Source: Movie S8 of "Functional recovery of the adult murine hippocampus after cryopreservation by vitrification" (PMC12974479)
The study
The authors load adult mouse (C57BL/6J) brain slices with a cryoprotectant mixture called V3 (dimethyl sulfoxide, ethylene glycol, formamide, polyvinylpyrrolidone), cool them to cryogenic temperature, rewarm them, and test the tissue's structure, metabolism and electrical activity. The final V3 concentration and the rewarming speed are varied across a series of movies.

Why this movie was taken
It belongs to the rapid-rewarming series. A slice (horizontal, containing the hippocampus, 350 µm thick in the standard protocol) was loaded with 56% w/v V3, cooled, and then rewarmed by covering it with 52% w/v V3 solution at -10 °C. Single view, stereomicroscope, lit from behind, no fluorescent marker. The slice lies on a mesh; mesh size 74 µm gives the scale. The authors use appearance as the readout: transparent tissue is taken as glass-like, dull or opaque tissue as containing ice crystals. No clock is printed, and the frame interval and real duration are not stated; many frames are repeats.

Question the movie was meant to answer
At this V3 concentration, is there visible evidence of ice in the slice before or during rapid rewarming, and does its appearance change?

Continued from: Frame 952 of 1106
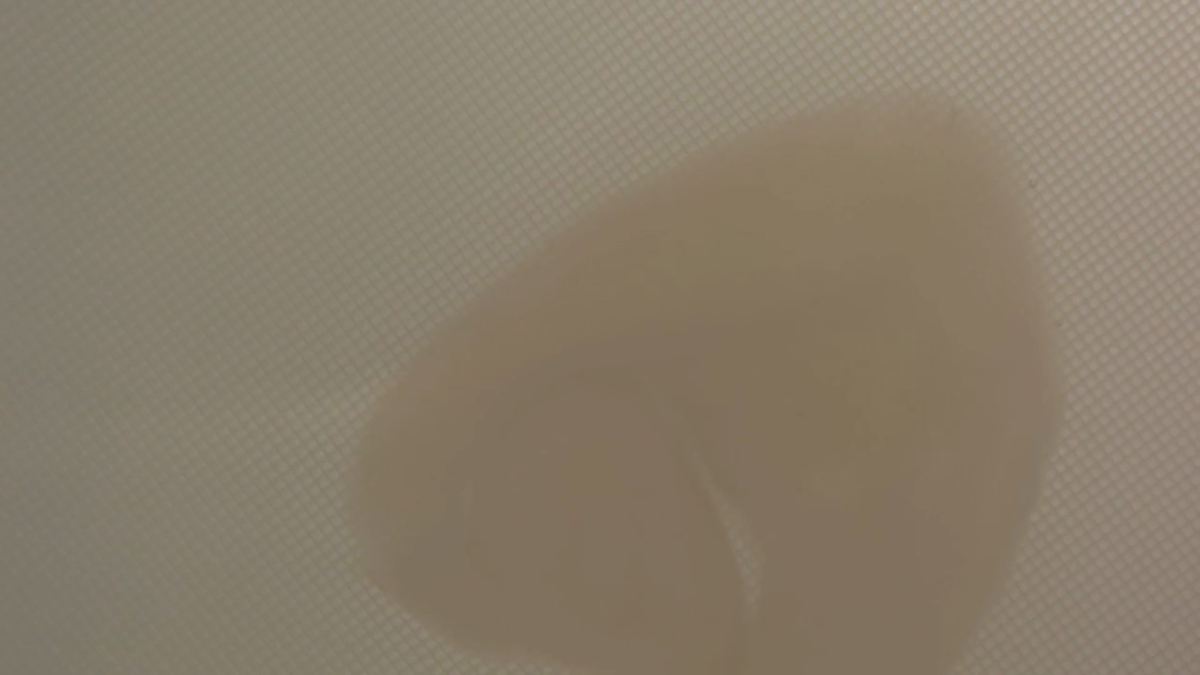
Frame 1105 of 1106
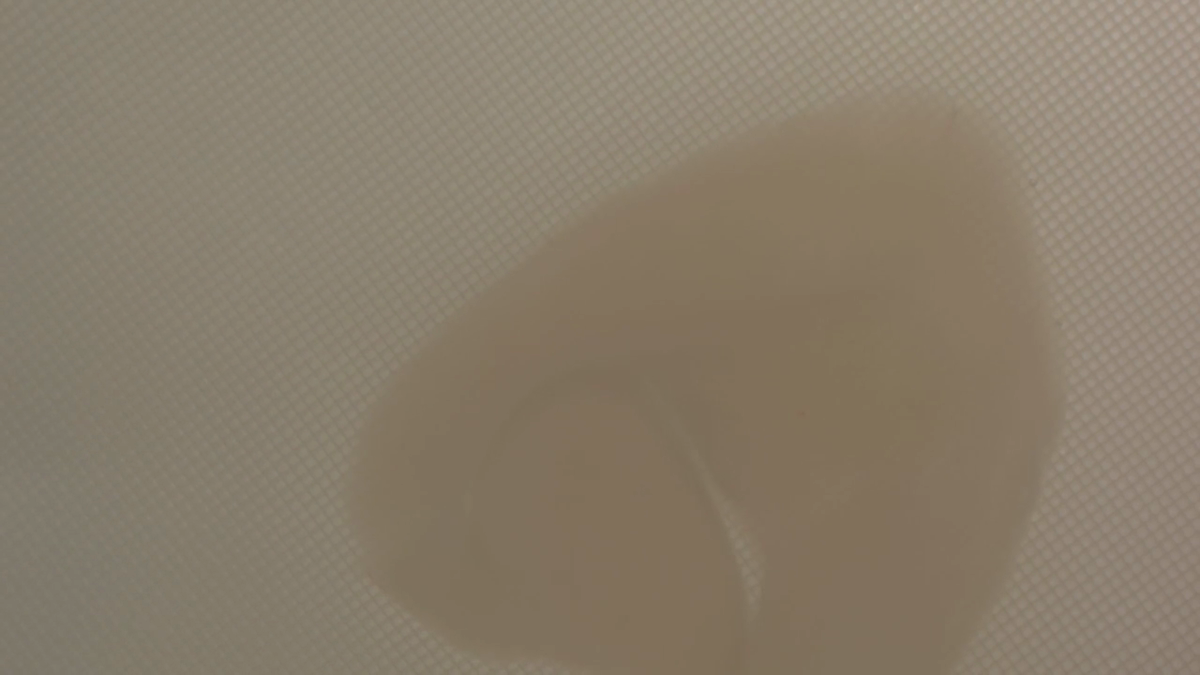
The slice ends the movie in the state it has held since it was flooded, with no visible ice growth, late clearing, cracking or swelling. The tract arching over the presumed hippocampal region and the narrow upper cleft are easier to follow than at the last note, but their sharpness varies over neighbouring frames. Small dark spots within that region also fade and return without enlarging, so they are not evidence of crystals. The margins and cleft width hold, so any exchange of V3 for water remains slow or balanced. The lobed dark patches seen against the straighter margin before flooding have not returned, although the tract is readable again, so they were probably not fixed anatomy.

The cortex still hides the mesh, so the tissue is translucent rather than clear, probably because membranes and myelin still scatter light. Overall, the slice at 56% V3 probably carried some local ice from cooling, which disappeared as the bath arrived, and rapid rewarming produced no visible spread of ice. Surface frost could mimic those patches, and a brief episode during the obscured flooding, or very fine ice earlier, remains possible. Recovery of metabolism or synaptic activity needs separate tests.

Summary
V3 replaces much of the water in neurons, glia and the spaces between them, so the remaining fluid can set as glass instead of growing crystals that would tear membranes. Warming is a second danger, because small nuclei can grow before the tissue passes its melting point. Through about frame 137 the slice was steady: mostly translucent, with darker bands that are probably myelinated tracts, but also with fine dark specks and sharply bounded, lobed dark patches against its straighter margin. None of these spread. Presumed 52% V3 flooded it at frames 147–153. The lobed patches shrank to a remnant by frame 153 and were essentially gone by about frame 159. Ripples, pipette shadow and an abrupt jump in the view hid parts of this stretch. From then to frame 1105, tract and layer contrast repeatedly faded and returned in place, which points to the light path, a likely cut near frame 469 or video compression, not the neuropil. The slice moved sideways at flooding, but once the view steadied its width was within about 1% of the earlier value. Frame numbers are the only clock, so rates and temperatures are unknown.

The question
Partly answered. Before flooding there is visible, though not conclusive, evidence of local ice: the lobed dark patches, which do not follow the tracts and do not reappear later. The authors describe partial crystallization during cooling in another 56% slice and slight crystallization at 57%, which fits. Most of the slice is no darker than slices they score as ice-free, so fine, dispersed ice there cannot be judged. During rewarming I saw no spreading front or lasting clouding. In the slowly warmed 56% slice, crystallization cut transmission by about a quarter and changed the tint; nothing similar appears here. Appearance did change at flooding. The loss of the patches probably records melting, or wetting of frost. The general lightening and smoothing is weaker evidence, because mesh contrast fell too and ice-free slices also lighten when flooded. A brief ice episode during frames 149–187 could have been hidden. Translucency does not prove a glass.

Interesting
First, the lobed patches could be ice in underloaded tissue; in a vitrified pig liver, ice was confined to tissue that presumably had not equilibrated with the cryoprotectant [PMC12474906]. Surface frost is the main alternative, and the specks, some of which lie on the mesh outside the rim, favour frost more. The second dark patch, beside the hippocampal region, leaves a faint trace after flooding and may partly be anatomy. Cryo-Raman imaging or X-ray diffraction before flooding, with an uncooled V3-loaded control, would test this.

Second, presumed myelinated tracts stay darker than grey matter whenever the view is clear. Ordinary myelin scattering is likely: uncleared mouse corpus callosum attenuates light more than cortex, and it cleared least in a simple immersion method [PMC6393517]. Slower V3 uptake by tracts is a guess. Regional Raman measurements of V3, or slices from hypomyelinated mice, could separate these.

Third, the slice shows no clear widening in the weaker bath, where dilution by water entry alone would predict about 2–3%. The change from before flooding to the end is about 0.5%. V3 leaving as water enters, slow exchange, or swelling in thickness could explain this. Confidence is moderate, since blur limits the edges. Timed thickness imaging and measured V3 efflux would test it.

